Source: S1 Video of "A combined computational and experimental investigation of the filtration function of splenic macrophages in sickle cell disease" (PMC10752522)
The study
The authors combine microfluidic experiments and computer simulations to measure how human red blood cells, normal or from sickle cell patients, adhere to and are retained by macrophages under different flow and oxygen conditions.

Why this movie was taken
It is one of the experiments used to calibrate the adhesion strength in the model. A single normal red blood cell, coated with IgG, is filmed with PMA-differentiated THP-1 macrophages (human cell line; about 16-22 µm across) on the floor of a microfluidic channel under normoxia (20% oxygen, 5% carbon dioxide), at 37°C. In these tests the flow velocity is increased while the contact between red cell and macrophage is watched. Single grey panel from an inverted microscope, apparently transmitted light; no fluorescent marker is described. Frame interval, scale, flow direction and the velocity at each moment are not given, and nothing is labelled in the frames. About half the frames are duplicates.

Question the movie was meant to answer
How does a normal red blood cell in contact with a macrophage behave under flow, and does its shape, position or attachment change?

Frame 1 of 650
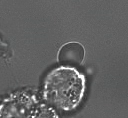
A red blood cell sits against a macrophage, and the experiment asks whether the bond between them can hold the red cell against rising flow. In the spleen, macrophages capture and clear aged or altered red cells. Here IgG on a normal red cell stands in for such a removal signal: Fcγ receptors on THP-1 macrophages are known to bind the Fc end of IgG, and clustered receptors can drive actin-based engulfment. Flow drags on the red cell, whose spectrin-supported membrane can stretch, so it may deform, pivot, peel away or be taken up.

At this moment the red cell is outside the macrophage, apparently held at one edge. Its free margin is smooth and rounded, and its paler centre fits the dimple of a discocyte seen roughly face-on, with no spikes or sickling. Its sides draw in slightly toward the macrophage, which could reflect tension at the contact, but the macrophage's dark halo hides the junction, so contact width and any early phagocytic cup cannot be judged. The macrophage is rounded and thick, with a strongly refractile edge and many granules or vacuoles, and it abuts other granular cells, probably also macrophages. One frame cannot show firm adhesion or flow direction.

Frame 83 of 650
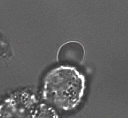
The red cell keeps its hold on the macrophage through this interval, with no visible pivoting, peeling or uptake. It stays at the same site on the macrophage's edge, and its smooth outline and pale central dimple persist, so the load on it has not visibly stretched its membrane further. That supports a lasting attachment, probably through IgG and Fcγ receptors. It says little about bond strength, because the flow at this moment is unknown and could still be weak. The slight narrowing toward the contact has not grown, so it may be a resting shape at the junction rather than a response to rising drag.

The macrophages are active inside: granules and vacuoles rearrange in the host cell and more clearly in its granular neighbour, which fits vesicle traffic along the cytoskeleton, though small focus changes could add to it. The host's outline holds steady, and no protrusion is seen climbing around the red cell.

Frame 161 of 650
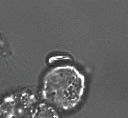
The red cell swings on its attachment without coming off, so its bond to the macrophage behaves like a hinge. It first narrows slightly, then flips from face-on to edge-on within about ten frames, now thin and strongly refractile because light crosses the disc lengthwise. Its length stays close to its former diameter, so this is mainly rotation of a disc, not collapse or uptake. After the flip, one end stays close to the macrophage while the other stands off, then swings down more slowly until the disc lies nearly parallel to the macrophage's edge.

Soon after the flip, free bodies begin to streak past above the floor, smeared by their speed, whereas none was seen crossing before it. Flow has therefore probably risen, and its torque is the likeliest cause of the flip. A small patch of IgG–Fcγ receptor bonds near the rim would allow this turning. The slower settling could be continued flow pressing the cell down, or new bonds forming as its face approaches; the dark halo hides whether contact widened. The macrophage's outline stays steady, with no visible engulfing protrusion, so active pulling is less likely.

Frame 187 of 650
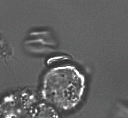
The red cell holds its new edge-on pose beside the macrophage through the interval, so after the flip it has settled into a stable position, with only a trace of further settling at its free end. Its bonds, probably IgG engaged by Fcγ receptors, resist whatever drag is acting now.

Late in the interval a free body, probably a small cluster of red cells, sweeps past. It appears beside the macrophage's far flank, next as a smear over the macrophage's edge and the red cell's attached end, then just beyond the free end, moving roughly two red cell diameters every two frames. Another body follows at the far flank. This sequence shows that flow runs from the far flank past the red cell, so the free end trails downstream of the attached end. The smearing comes largely from speed.

The bound cell does not respond measurably to this close passage: its length, thickness and tilt stay as they were just before. The disturbance was therefore too brief or too weak to bend the membrane visibly or shift the bonds. The macrophage keeps its outline, with no engulfing protrusion visible.

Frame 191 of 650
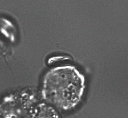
The red cell stays bound to the macrophage while free red cells pass close by, so its attachment survives these brief disturbances. Its edge-on pose, thickness and position do not change measurably as they go by, which suggests that the passing bodies add little load compared with the steady flow it already bears.

A cluster appears sharp and highly refractile beyond the bound cell's free end, then at the edge of view, probably the one that swept past just before; its several lobes suggest a few red cells stuck together, perhaps by the IgG coat. It now covers less distance between frames than it did beside the macrophage, which would fit a descent toward slower flow near the floor, though flow itself may have dipped. A second blurred body crosses the macrophage's flank in the same direction, so the brightening inside the macrophage then is optical rather than vesicle traffic. The repeated one-way passage supports flow toward the free end.

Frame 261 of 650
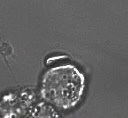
The red cell keeps its hold as the free cluster is carried away early in the interval, and as further blurred bodies streak past higher in the channel, so none of these encounters dislodges it. It does begin to creep toward its free end, by roughly 0.2 micrometre relative to the macrophage if the disc is about 8 micrometres across. Drag may be pulling the contact slowly downstream.

The bound disc also changes its look: its refractile strip goes from a double-edged crescent to a thinner, straighter, slightly steeper bar, mostly in the later part. With its length nearly unchanged, the disc has probably rolled a few degrees closer to true edge-on about its bonds. Flattening under drag is also possible. A slow focus shift could exaggerate the thinning, because a low-contrast, floor-attached cell or remnant, there since the start, sharpens over the same frames along with its fine process, probably a retraction fibre.

The macrophage still shows no engulfing protrusion. Its granules and ring-like vacuoles shift relative to one another, which fits continuing vesicle traffic.

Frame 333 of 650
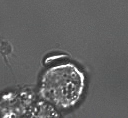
The red cell remains bound, but it keeps creeping slowly along the macrophage's edge in the direction of its free end. Its edge-on disc keeps nearly the same length and tilt while moving about 0.3 micrometre relative to the macrophage. The motion is gradual, unlike the earlier flip. Free cells still pass now and then, with a blurred one crossing the macrophage's far flank late in the interval, but the creep runs on steadily without a jump then, so sustained drag is a likelier driver than these encounters.

The macrophage's rim beside the red cell's attached end becomes slightly more angular, and that corner shifts the same way. The bonds may therefore be moving with a yielding membrane and cortex rather than breaking, either because drag pulls on them or because the macrophage is remodelling its own surface. Slow bond turnover at the contact is also possible, and the halo still hides it.

No protrusion rises around the red cell. Inside the macrophage, two small vacuoles near that flank give way to one bright-rimmed ring, and the larger vacuole cluster rearranges. This fits vesicle traffic or fusion, though one vacuole may simply have left focus.

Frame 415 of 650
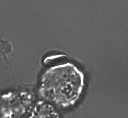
The red cell holds its attachment and continues to creep toward its free end, a little more slowly than before. It travels about 0.2 micrometre relative to the macrophage; only about a third of its apparent displacement is shared with the macrophage and its neighbours as drift. Its edge-on disc keeps its length, while its free end gradually looks more hooked toward the macrophage. This could be slight membrane bending or a small roll, though changing focus could mimic it. A large, blurred body, probably free red cells above the floor, passes beyond the macrophage's far flank without visibly disturbing the bound cell.

The macrophage's corner beside the red cell's attached end shifts the same way, so contact and cortex are probably still being drawn along together. It raises no visible engulfing protrusion. Inside, the elongated central vacuole gives way to a cluster of smaller dark ones, and the ring near the rim loses its clear outline. Vesicle movement or fission could do this, but the floor-attached body's process also fades, so focus drift may contribute. The fusion suggested earlier is therefore less secure.

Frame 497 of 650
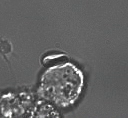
The red cell stays anchored and its slow creep stops early in the interval, while the macrophage's surface beside it slowly changes shape, so the contact holds as the host cell yields or remodels. The rim beneath the red cell's attached end gradually becomes slightly concave next to a sharper corner, and the neighbouring rim turns beaded late in the interval. Pull through the bonds, probably IgG–Fcγ receptor, could draw the membrane and actin cortex into that corner, and a cortex stretched until it balances the drag would explain why the creep ends. Small actin-driven ruffles could change the rim without any pull. No protrusion wraps the red cell, so engulfment is still not evident.

The disc keeps its length and tilt, even as a blurred free body sweeps from the far flank, close over the red cell and away beyond its free end, again showing the flow direction. Its free end now looks less hooked as the floor-attached process sharpens again, so the earlier bending was probably at least partly focus drift.

Inside the macrophage, vacuoles near the neighbouring cells resolve into a ring and the central cluster coarsens, through vesicle traffic, fusion or the same focus change.

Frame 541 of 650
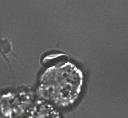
The macrophage reshapes its surface directly beneath the red cell, while the red cell stays bound. The shallow concavity in the rim deepens gradually into a break between two offset edges, and a faint grey sliver appears between the deeper edge and the red cell's dark halo. This could be a thin membrane fold or small actin-driven ruffle rising at the contact, or a bit of cortex drawn up by loaded bonds. It is the first hint of a local response under the red cell, but it does not wrap the disc, so it is not evidence of engulfment. Overlapping edges at different heights could produce the same look.

The red cell keeps its length, tilt and place. Its strip now shows a paler grey core between two edges, which fits a tiny roll or a focus change.

Small dark vacuoles become more distinct near the corner and adjoining rim, either by trafficking there or by coming into focus; the larger central cluster mostly keeps its arrangement.

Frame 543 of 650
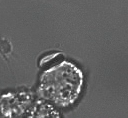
The red cell jerks toward its free end and takes the macrophage's surface with it, so the bond holds while the host's membrane and cortex yield. Within two frames, the disc shifts and tilts more steeply, its free end swinging down by a micrometre or two, while its length barely changes. The macrophage's corner beside the attached end moves the same way, and the broken, concave rim beneath becomes a nearly straight edge parallel to the disc. Vacuoles, the far rim and neighbouring cells stay put, ruling out stage drift.

This local, abrupt shift fits a step up in flow, with drag transmitted through bonds, probably IgG–Fcγ receptor. It is directed broadly downstream, as judged from the earlier passing free cells, and strengthens the earlier idea that the corner marks mechanical coupling. Sudden release of a few bonds could also contribute.

The grey sliver is no longer distinct, so the possible ruffle noted earlier was more likely a passive fold or overlapping edges, now pulled flat or hidden. No engulfing protrusion is visible.

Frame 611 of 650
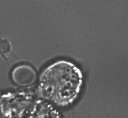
The red cell loses its long-held site on the macrophage, in two fast steps separated by a hold. First, continuing the jerk, it rolls from edge-on to a broad, tilted disc overlapping the host's margin, probably as rising flow twists it about its bonds. The macrophage's rim beneath becomes a concave pocket as the disc turns, and this pose then barely changes, so the bonds and cortex bear the load for a time.

Late in the interval the macrophage's rim lets go first: the pocket springs out within about two frames while the red cell is still alongside, leaving a smooth, convex edge without the corner. This fits elastic recoil as IgG–Fcγ receptor bonds rupture. The pocket was therefore probably mechanical rather than an engulfing cup, though overlapping edges could exaggerate it.

The red cell then slides and turns around the host's downstream side, reaching a place beside the granular neighbour nearly one cell diameter away. It is still moving from frame to frame, so it has not visibly settled into a new hold. It keeps a smooth, nearly round outline, without visible uptake or lasting stretch. A halo now separates it from the host, but a fine residual tether could remain unseen.

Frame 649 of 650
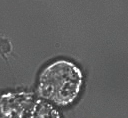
The red cell detaches completely and is swept away, so the contact ends in release rather than engulfment. It can be followed without a break: its round outline becomes an ellipse, then a thin refractile bar as it tumbles edge-on past the granular neighbour, and it leaves view within about eight frames. It moves slowly at first and then faster, and much more slowly than the free cells seen passing earlier. That fits a cell leaving the sheltered flow close to the floor and in the host's lee, and its path bends around the downstream side of the macrophage rather than running straight with those cells. Any residual tether or new bond to the neighbour was too weak to hold.

The macrophage stays anchored and keeps its smooth, convex rim, with no visible tether or red cell fragment, which supports the view that the earlier pocket was mechanical. A submicroscopic membrane piece could still remain. Its vacuoles continue to rearrange.

The intact IgG-coated cell was therefore held through most of the recording, pivoted, then released, probably as drag exceeded the IgG–Fcγ receptor bonds; the threshold velocity cannot be read here.

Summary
Splenic macrophages hold and clear red cells that carry removal signals. Here the signal is IgG, probably bound by Fcγ receptors on the macrophage, while flow pulls the red cell away. Real times cannot be given because the frame interval is unknown.

The red cell began as a face-on disc at the macrophage's edge (frames 1–83). At frames 97–105 it flipped edge-on without coming off, as if hinged on a small bond patch, and its free end settled by about frame 165. Free red cells streaked past from frame 119 on, and those followed at frames 183–191 and 429–433 ran from the macrophage's far flank past the red cell and beyond its free end, which gives the flow direction. None dislodged it. It held edge-on through frame 541, creeping downstream by well under a micrometre until about frame 425, then staying put. The macrophage's rim beside the contact became angular by frame 333, then concave and broken by frame 541. At frames 541–543 the red cell jerked downstream and pulled this rim with it. By frame 557 it had rolled to a broad disc over a pocket in the rim, where it held until about frame 603. The pocket sprang out by frame 605, the red cell slid away around the host's downstream side, and it tumbled out of view by frame 619. The macrophage stayed anchored with a smoothly convex rim.

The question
The movie answers this partly. The red cell's position and attachment clearly change: it pivots (frames 97–165), holds edge-on with slow creep (to 541), jerks and rolls (541–557), holds again (557–603) and detaches completely (603–619). Its apparent shape changes strikingly, but mostly because the disc rotates. Its length barely changes while edge-on, and it looks smooth and nearly round after leaving its site, so no large lasting stretch is evident; slight bending remains uncertain because of focus changes. No engulfment is seen. Rising flow probably drove the pivot and release, but velocity and scale are not given, so neither threshold nor bond strength can be read. The halo also hides contact width.

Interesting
1. The macrophage's surface deforms with the red cell (frames 333–603) and springs back before the cell has moved away (603–605). Its membrane and cortex may share the load, so a rigid-macrophage model could misjudge adhesion. I am fairly confident of the coupling and of the recoil, less so of what shaped the rim earlier, since active ruffling could contribute. Imaging labelled actin and membrane during stepped flow, with and without actin inhibitors, would test this.

2. The red cell pivots before it detaches, suggesting a small bond patch near its rim. In the study's companion movie, a pair of sickle cells under normoxia also turns from face-on toward edge-on while attached, so this may be a common response of bound discs to flow. Turning might also bring the face closer to the macrophage and add bonds. The pivot is clear; bond gain is a guess. Interference reflection or labelled IgG could measure contact area, with side-view imaging for orientation.

3. The macrophage shows no visible engulfment despite the IgG coat. THP-1 cells can take up antibody-coated human red cells, mainly through FcγRI in a line that also carried added FcγRIIIA (PMC9749970), but in a similar chip they needed about 21 minutes on average to internalise sickle-patient red cells under normoxia (PMC9963977). Too short a time is therefore plausible, as are too little IgG or too small a contact. I am moderately sure that no uptake began, since a shallow cup could hide in the halo. Varying IgG dose and contact time, with Fcγ receptor blockade and an actin reporter, would separate these.

